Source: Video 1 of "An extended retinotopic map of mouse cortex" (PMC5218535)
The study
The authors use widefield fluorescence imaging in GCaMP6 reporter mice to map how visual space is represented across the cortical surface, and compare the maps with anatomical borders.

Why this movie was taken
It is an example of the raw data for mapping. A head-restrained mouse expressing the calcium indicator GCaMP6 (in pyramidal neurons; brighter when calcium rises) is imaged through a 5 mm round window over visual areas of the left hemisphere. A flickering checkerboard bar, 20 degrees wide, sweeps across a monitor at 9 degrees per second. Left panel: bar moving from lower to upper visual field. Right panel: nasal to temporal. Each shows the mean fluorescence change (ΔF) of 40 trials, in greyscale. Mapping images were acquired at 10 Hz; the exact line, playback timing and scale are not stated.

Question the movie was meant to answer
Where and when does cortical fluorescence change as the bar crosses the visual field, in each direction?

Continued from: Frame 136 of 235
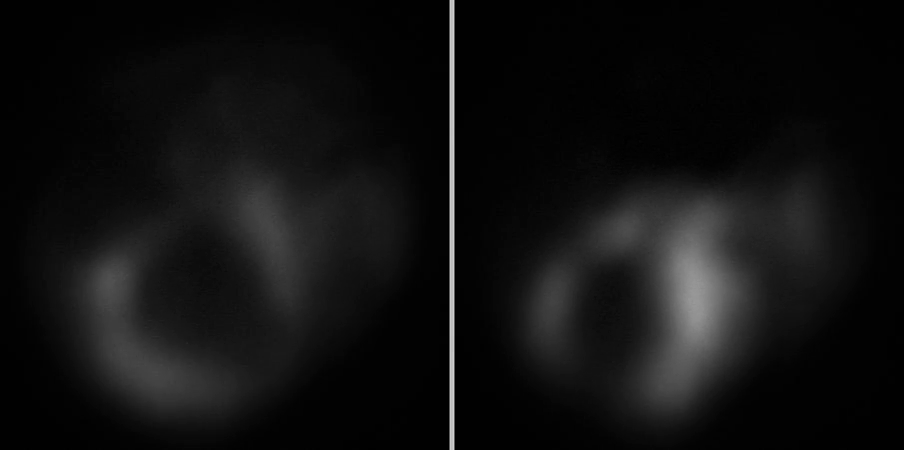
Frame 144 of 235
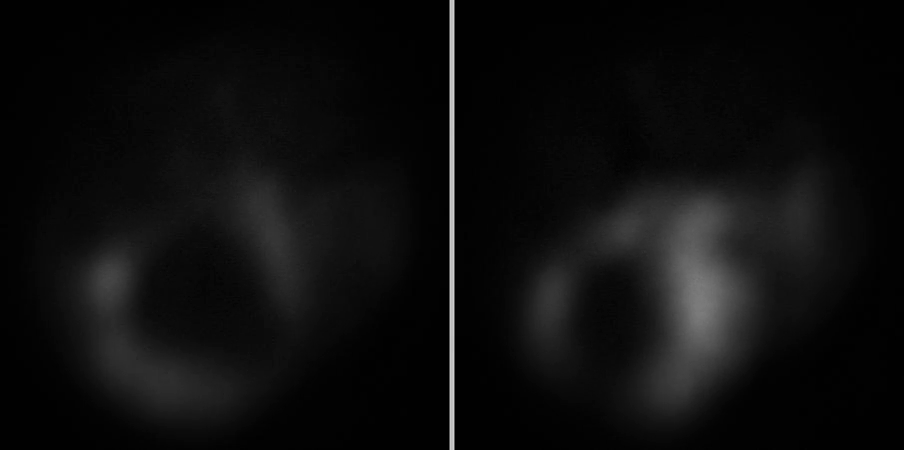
The inner ridge of the horizontal-sweep response is still travelling, but newly driven neurons no longer fully replace those losing the bar. Its peak GCaMP6 signal, nearly level over the last two intervals, declines steadily as the ridge edges a little farther toward the outer patch. The inner margin loses signal while the outer flank weakens less and forms a rounded bulge, so clearance behind the front now outweighs entry ahead. In the stimulus file the bar is only about two-thirds of the way through its sweep here, so it has not run out of screen; it may be reaching temporal positions that drive this cortex less strongly. The ridge's upper part holds, and a notch sets it off from the bulge, perhaps a neighbouring area or simply a vessel. The opposite arc dims slightly in place, and the outer patch changes little.

In the vertical sweep, calcium keeps clearing from the crescent's lower arc and the oblique strip. The small upper focus fades more slowly, so its neurons may be driven later or longer, although slower clearance alone would look the same.

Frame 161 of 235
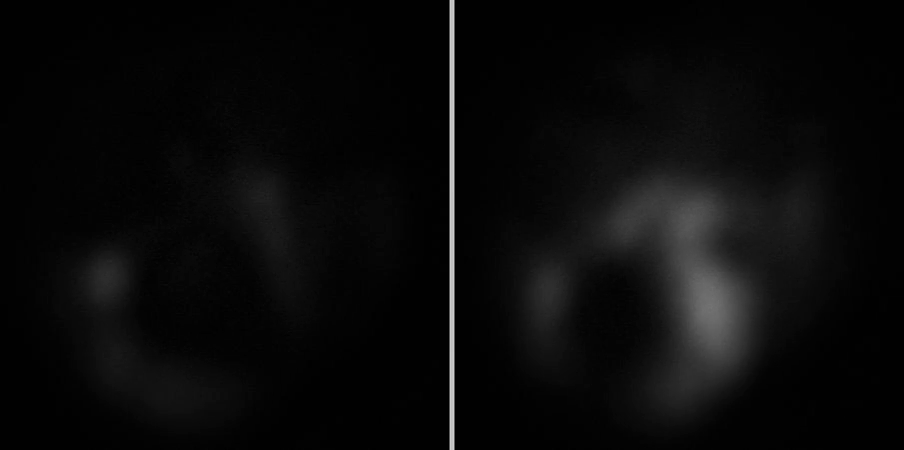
The horizontal-sweep response is dividing into two populations with different behaviour. The bulge of the inner ridge still moves a little farther outward and slightly away from the upper part while losing its inner margin and lower tail. Its peak GCaMP6 signal drops only slightly, so newly driven temporal neurons are still replacing much of what is lost, and the decline I reported last time has slowed. The upper part does not follow: it spreads modestly along the top of the hollow into a short arch, and the notch deepens between it and the bulge. Activity growing in another direction favours a neighbouring higher area with its own map over a vessel alone. The opposite arc keeps a small upper focus as its lower part fades, and the outer patch dims, so its input has probably ended.

In the vertical sweep, calcium keeps clearing steadily from the crescent and oblique strip. The small focus also fades, but more slowly and in place, leaving it nearly isolated; late drive or slow clearance both still fit.

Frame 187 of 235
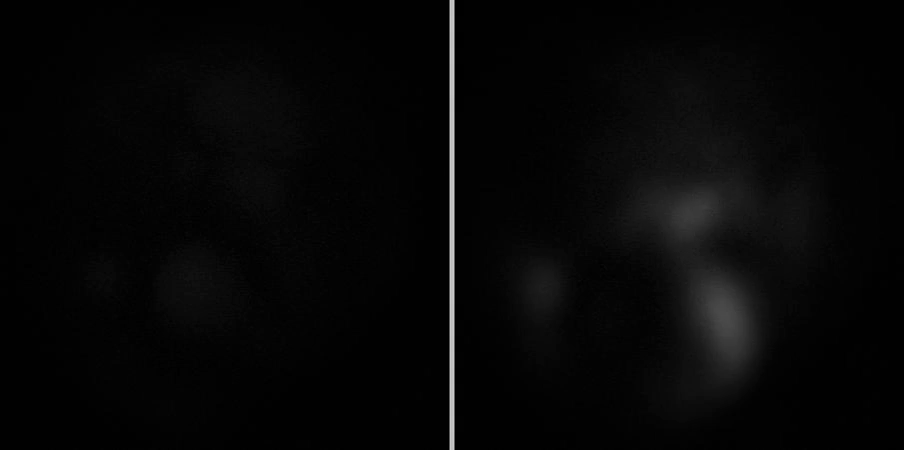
In the horizontal sweep, calcium clearance now outweighs entry almost everywhere, probably because the bar, now close to the temporal end of its sweep, is leaving the field these neurons view. The bulge dims steadily and narrows to an oval as its inner margin and lower tail empty first. Its peak still creeps slightly outward, but with little gain ahead, so unequal decay now explains this shift better than new recruitment. The upper arch retreats to a compact focus, losing the limb over the hollow first, and the bridge to the bulge fades. Separate foci fit distinct areas, though a vessel could still accentuate the gap. The opposite arc's focus fades in place.

In the vertical sweep, the crescent, oblique strip and small focus sink nearly to background, leaving no sign of sustained drive. Meanwhile, a faint round patch appears in the original core and a diffuse one in the upper cortex. The core patch is already faintly present by frame 170, and in the stimulus file the vertical bar disappears at about frame 175, so the bar's disappearance did not start it. Recovery from delayed blood absorption fits better and would make the earlier hollow partly haemodynamic. The hollow had fallen well below its level before the bar appeared, and the core is still below it now. Residual spontaneous or rebound activity is also possible.

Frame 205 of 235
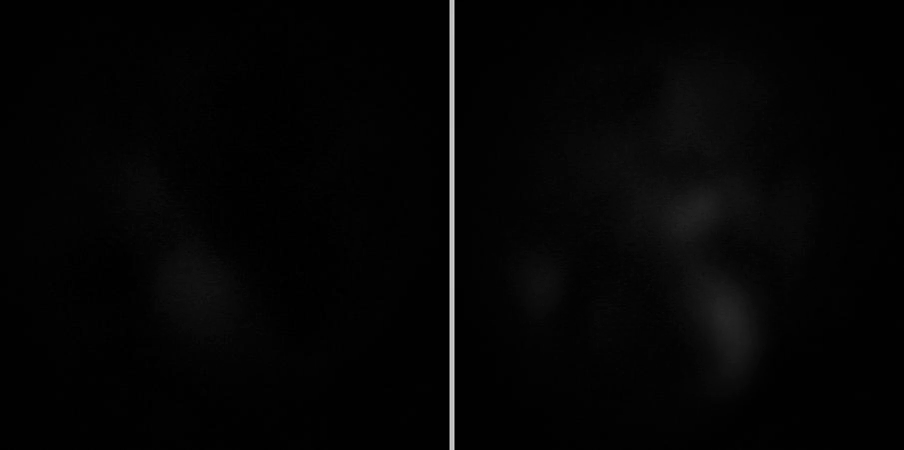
Calcium is now mostly draining from the horizontal-sweep populations, with no clear new front, so the bar has probably left their receptive fields; in the stimulus file it goes off the monitor at about this frame. GCaMP6 signal in the bulge falls steadily to well under its earlier level. Its brightest part stays almost in place, slipping only slightly toward the lower end as the upper end fades. The upper focus and the opposite arc's focus fade too. This parallel decline fits indicator decay after drive ends, though lingering firing could prolong it. A very faint patch in the upper cortex becomes slightly more distinct, perhaps residual spontaneous activity.

In the vertical sweep, the core's faint signal persists, rises a little and lengthens into an oblique band, while the diffuse upper-cortex patch disappears. Their opposite behaviour argues against one global arousal signal. The bar has been off for about 3 s and the core is still climbing slowly, which favours recovery from blood absorption over a brief offset response. The core also resembles the faint patch with an extension at the movie's start, so it may be returning to the state in which the next sweep finds it.

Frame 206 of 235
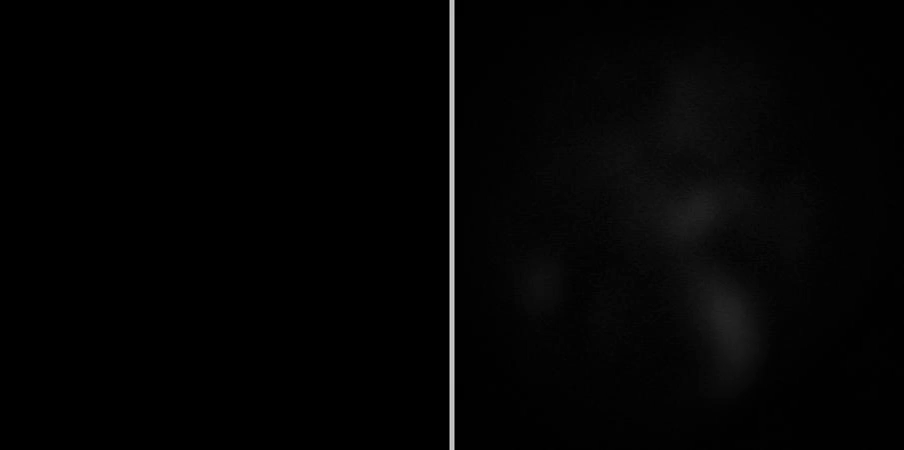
The vertical-sweep neurons have not suddenly fallen silent: their recording has almost certainly ended. The core's faint oblique band and the background grain vanish together in a single frame, leaving uniform black. Calcium clearance and GCaMP6 unbinding would dim each population gradually, as in every earlier decay here, and blood absorption could not erase the whole window so evenly. The length also fits: the study's vertical stimulus lasts about 20.5 s, or 205 frames at 10 Hz, and is shorter than the horizontal one because the bar has less of the monitor to cross. The band was still present in the last usable frame, so whether it was recovery from blood absorption or spontaneous or rebound activity stays unresolved, as does its carryover into the next sweep.

The horizontal-sweep average continues, and its neurons still show no new drive. GCaMP6 signal in the bulge, the upper focus and the opposite arc's focus dims slightly in place, consistent with calcium continuing to clear after the bar has left their receptive fields, though one frame adds little.

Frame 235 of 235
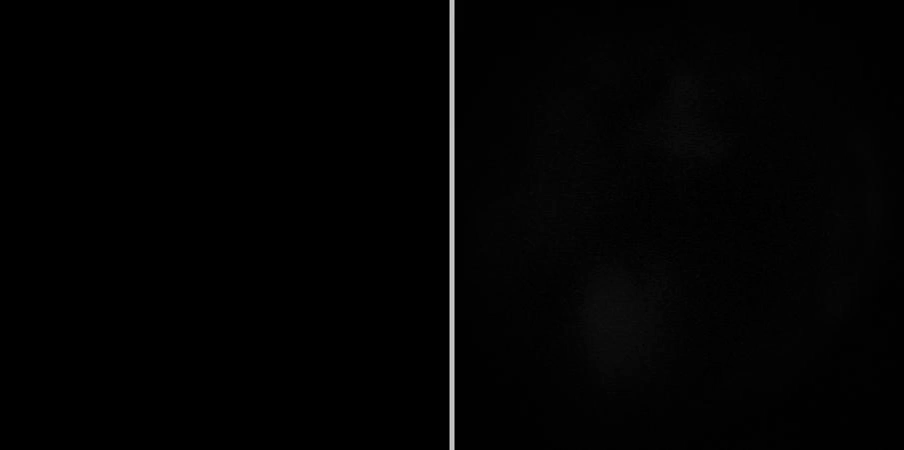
The neurons driven last by the horizontal sweep finish returning toward rest. GCaMP6 signal in the opposite arc's focus disappears first, then the bulge and upper focus sink to background almost in place, as expected when calcium clears without new visual drive. During this decay a different group emerges: a faint, broad patch rises in the earlier hollow, between the arc and the bulge, and persists to the end. It lies where the sweep's first strip was driven, well behind the outgoing front, so it is not a continuation of that travel.

The vertical sweep's early core returned in the same late, weak way. This repetition makes unstructured spontaneous activity, which I had kept open, less likely. Slow recovery from blood absorption fits the gentle onset. The bar's disappearance is a poor common cause: in the vertical sweep the return began before the bar went off, and here it becomes clear only about a second after, whereas the bar's appearance drove cortex within a few tenths of a second. Rebound firing could still contribute. With a faint upper-cortex patch still present, the final pattern resembles the two patches at the start, so the glow may be this cortex's usual state between sweeps. Separating calcium from blood effects would need a haemodynamic control.

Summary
In mouse visual cortex, each area maps visual space, so a sweeping bar should excite successive groups of neurons; firing raises calcium and brightens GCaMP6. The study's stimulus files last 23.5 and 20.5 s at 60 Hz, matching these recordings at 10 Hz, so one frame is probably 0.1 s and the bar appears near frame 20. Cortex was near rest until then. From frames 22–24 much of the window rose briefly in both sweeps, probably a response to the bar's appearance. In the vertical sweep, one compact population strengthened while leaning steadily to one side; from about frame 60 its first-driven side faded as the far flank gained, and activity travelled outward to a crescent (frames 60–117), which then decayed largely in place beside an oblique strip. In the horizontal sweep, an elongated population stopped brightening by about frame 60, then split into two ridges moving apart around a deepening hollow (frames 67–102). One ridge travelled outward until about frame 161; the other became an arc that mostly faded. This fits mirror-image maps diverging from a shared nasal border, probably V1 and a lateral area. Responses then decayed (frames 187–235). The vertical recording ended after frame 205, while weak signal returned to the horizontal sweep's hollow.

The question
Largely answered for place and order. In the horizontal sweep, neurons respond first in one elongated region (peak near frame 57), then along two flanks: the inner flank peaks progressively later, near frames 83, 107, 136 and 157 with distance, while the opposite flank peaks by about frame 88. In the vertical sweep, successive sites from core to outer rim peak near frames 60, 73, 86, 100 and 116, so this is travel, although unequal decay and blood absorption also shape the later crescent. Satellite populations peak at different times, as separate areas could. Bar positions follow only if the stimulus files and recordings start together, which the matching lengths and onset support. Area identities are not shown; those need map-sign analysis and anatomical borders.

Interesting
1. Both sweeps leave a dark hollow over partly overlapping early-driven cortex (frame 144), and faint signal later returns there (from about frame 170 vertical; 205–217 horizontal). The hollow falls below its level before the bar, and the vertical return begins before the bar disappears, so a common offset response is unlikely. Blood absorption can rival sensor signals in size [PMC12119086] and may explain both; rebound firing is possible. Confidence: high for the pattern, low to moderate for the cause. Test: image a calcium-independent fluorophore or isosbestic signal, reverse the sweeps and record spikes.

2. A brief rise spreads through much of the window within about half a second of the bar's appearance, in both sweeps, and subsides by about frame 38. It is probably an onset response rather than map position, and could bias early map phases. Confidence: high for the rise, moderate for the cause. Test: fade the bar in gradually, or start it off-screen at varied times.

3. The vertical sweep's elongated side patch peaks near frame 93, about 3 s after the core's first-driven neurons, and is nearly gone by 144. It may be a higher area with displaced or larger receptive fields, although neighbouring regions also peak near frames 93–102. Confidence: moderate. Test: map receptive fields there with small stimuli and two-photon imaging.

